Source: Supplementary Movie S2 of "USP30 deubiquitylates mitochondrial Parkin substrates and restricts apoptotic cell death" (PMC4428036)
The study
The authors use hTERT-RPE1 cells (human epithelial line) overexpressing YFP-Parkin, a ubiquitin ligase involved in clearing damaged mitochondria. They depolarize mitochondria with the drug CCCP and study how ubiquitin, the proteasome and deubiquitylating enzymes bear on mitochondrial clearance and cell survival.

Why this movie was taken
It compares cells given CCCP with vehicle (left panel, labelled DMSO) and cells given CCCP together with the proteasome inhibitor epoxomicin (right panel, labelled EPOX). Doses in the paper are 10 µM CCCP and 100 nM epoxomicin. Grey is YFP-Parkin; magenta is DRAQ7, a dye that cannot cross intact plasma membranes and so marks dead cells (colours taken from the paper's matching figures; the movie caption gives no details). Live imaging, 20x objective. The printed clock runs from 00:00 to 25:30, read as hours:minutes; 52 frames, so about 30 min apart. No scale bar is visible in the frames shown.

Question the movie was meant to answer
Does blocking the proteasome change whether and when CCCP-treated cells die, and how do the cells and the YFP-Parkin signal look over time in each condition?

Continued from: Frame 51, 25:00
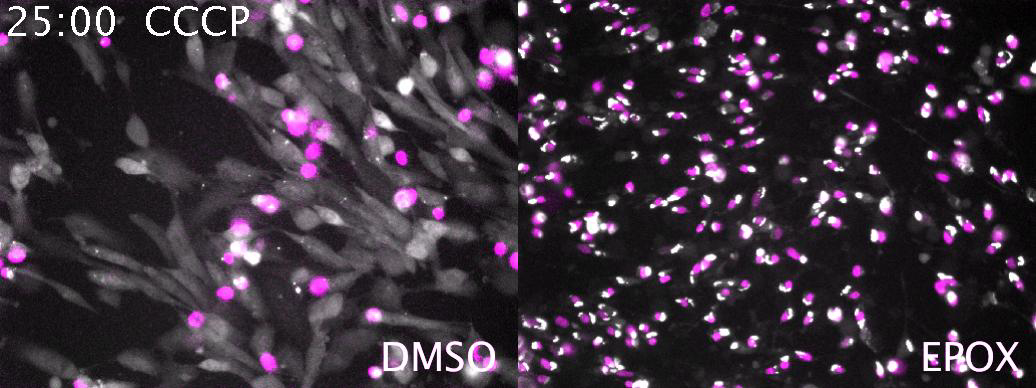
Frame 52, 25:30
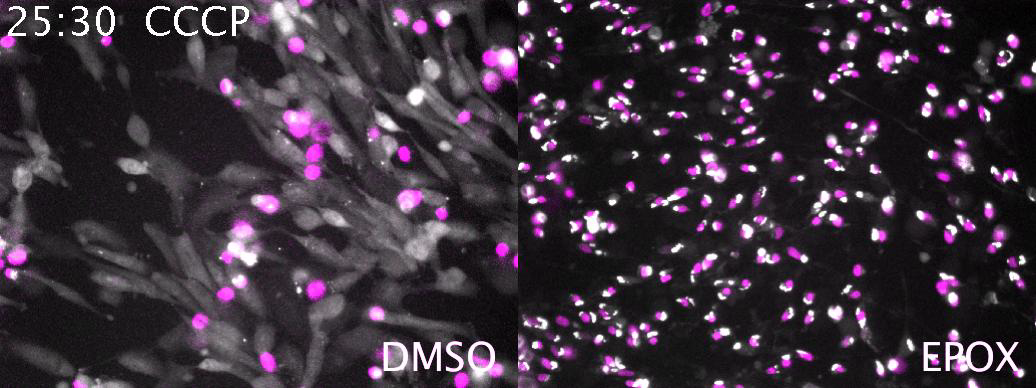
Epoxomicin-treated cells end the movie still dying: roughly ten more stain and faint DRAQ7 signals strengthen beside Parkin clumps that have not dispersed. The pace is below the peak of the surge, probably because few unstained cells remain.

Most vehicle cells remain spread, motile and diffuse for Parkin. In the close-up, the granule-bearing cell that was admitting dye now has a compact, more strongly stained nucleus, completing its membrane failure. A spindle-shaped cell rounds up while excluding DRAQ7, so it could be entering mitosis or starting to die. The bright, rounded cell still excludes dye, so collapse can precede membrane failure by many hours, if it is dying at all.

Overall, vehicle cells die in a limited early wave and survivors largely disperse Parkin, whereas proteasome-inhibited cells keep clumps and die later in far greater numbers. Proteasome activity seems needed for clump dispersal, in line with its early role in mitophagy in Parkin-expressing HeLa cells (PMC11864704), and possibly for long-term survival. Whether persistent mitochondria, lack of free ubiquitin or epoxomicin's own toxicity kills the cells is unresolved.

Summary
Damaged mitochondria normally recruit Parkin through PINK1 (known from other work); Parkin then coats them with ubiquitin for proteasomal and autophagic handling. Here a few cells already carried YFP-Parkin granules or rings at 00:00. By 01:30–02:00 most cells in both conditions had moved soluble Parkin onto perinuclear mitochondria, and by 05:00 these had been gathered into compact clumps, larger under epoxomicin, with almost no new death.

The conditions then diverged. Between 05:00 and 13:30 vehicle cells lost about three-quarters of their clumps (roughly 200 to 50 in the field) while diffuse Parkin became prominent, and most survivors were diffuse thereafter. Mitophagy, deubiquitylation or both could produce this. Epoxomicin-treated cells kept solid clumps throughout. Vehicle cells died mainly between 08:00 and 17:00, often collapsing before admitting DRAQ7, and survivors stayed spread and motile. Epoxomicin-treated deaths were rare early, overtook vehicle by 17:00, and rose steeply: about 30 stained bodies at 19:00, 90 at 22:30 and 190 at 25:30, when most clumps lay beside stained nuclei.

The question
Partly answered. Adding epoxomicin changes both timing and extent of death: at 13:30 vehicle cells have clear new deaths while few epoxomicin-treated cells do; by 19:00 the latter are catching up, and at 25:30 most of them appear DRAQ7-positive while many vehicle cells survive. Parkin recruitment looks alike at 02:00, but only vehicle cells largely regain diffuse Parkin. Proteasome inhibition also blocks mitochondrial removal in Parkin-expressing HeLa cells (PMC11864704). In companion movie S1, PINK1-depleted cells given CCCP neither gather Parkin nor gain DRAQ7-positive cells over 24 hours, while its control cells die, so early vehicle death probably follows the PINK1–Parkin response rather than CCCP alone. The contrast is clear; its cause is not. Without an epoxomicin-only control, late death could reflect inhibitor toxicity, unresolved mitochondria or both. One field per condition makes the early protection tentative. The vehicle field is also the recording shown as the nontargeting-siRNA control (NT1) in movie S3, so these cells were probably transfected too.

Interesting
1. Parkin recruitment appears to jump between 01:00 and 01:30. This could be a phospho-ubiquitin threshold, but cells in both conditions also hardly moved before 01:00, so the first images may be closer together than the clock says. The jump is seen; its speed and mechanism are uncertain. Imaging every two minutes with a membrane-potential dye, across PINK1 levels, would test it.

2. Dying cells differ in form. Vehicle cells often collapse into bright bodies that exclude DRAQ7 for an hour or more, suggesting apoptosis; many epoxomicin-treated cells stain beside intact clumps without that collapse. A few vehicle cells also die without it, one inside a persistent Parkin ring. Death routes may differ, with moderate-to-low confidence because low soluble Parkin could hide shrinkage. A caspase reporter, a cytosolic marker, and caspase or necroptosis inhibitors would help.

3. A vehicle survivor with diffuse Parkin probably divided (21:00–22:30). Survivors may live on glycolysis without functional mitochondria, or CCCP may have lost effect. The split is fairly convincing, the explanation uncertain. Tests: a chromatin marker, a matrix marker unaffected by potential, mitochondrial DNA counts, and late fresh CCCP to see whether Parkin is recruited again.

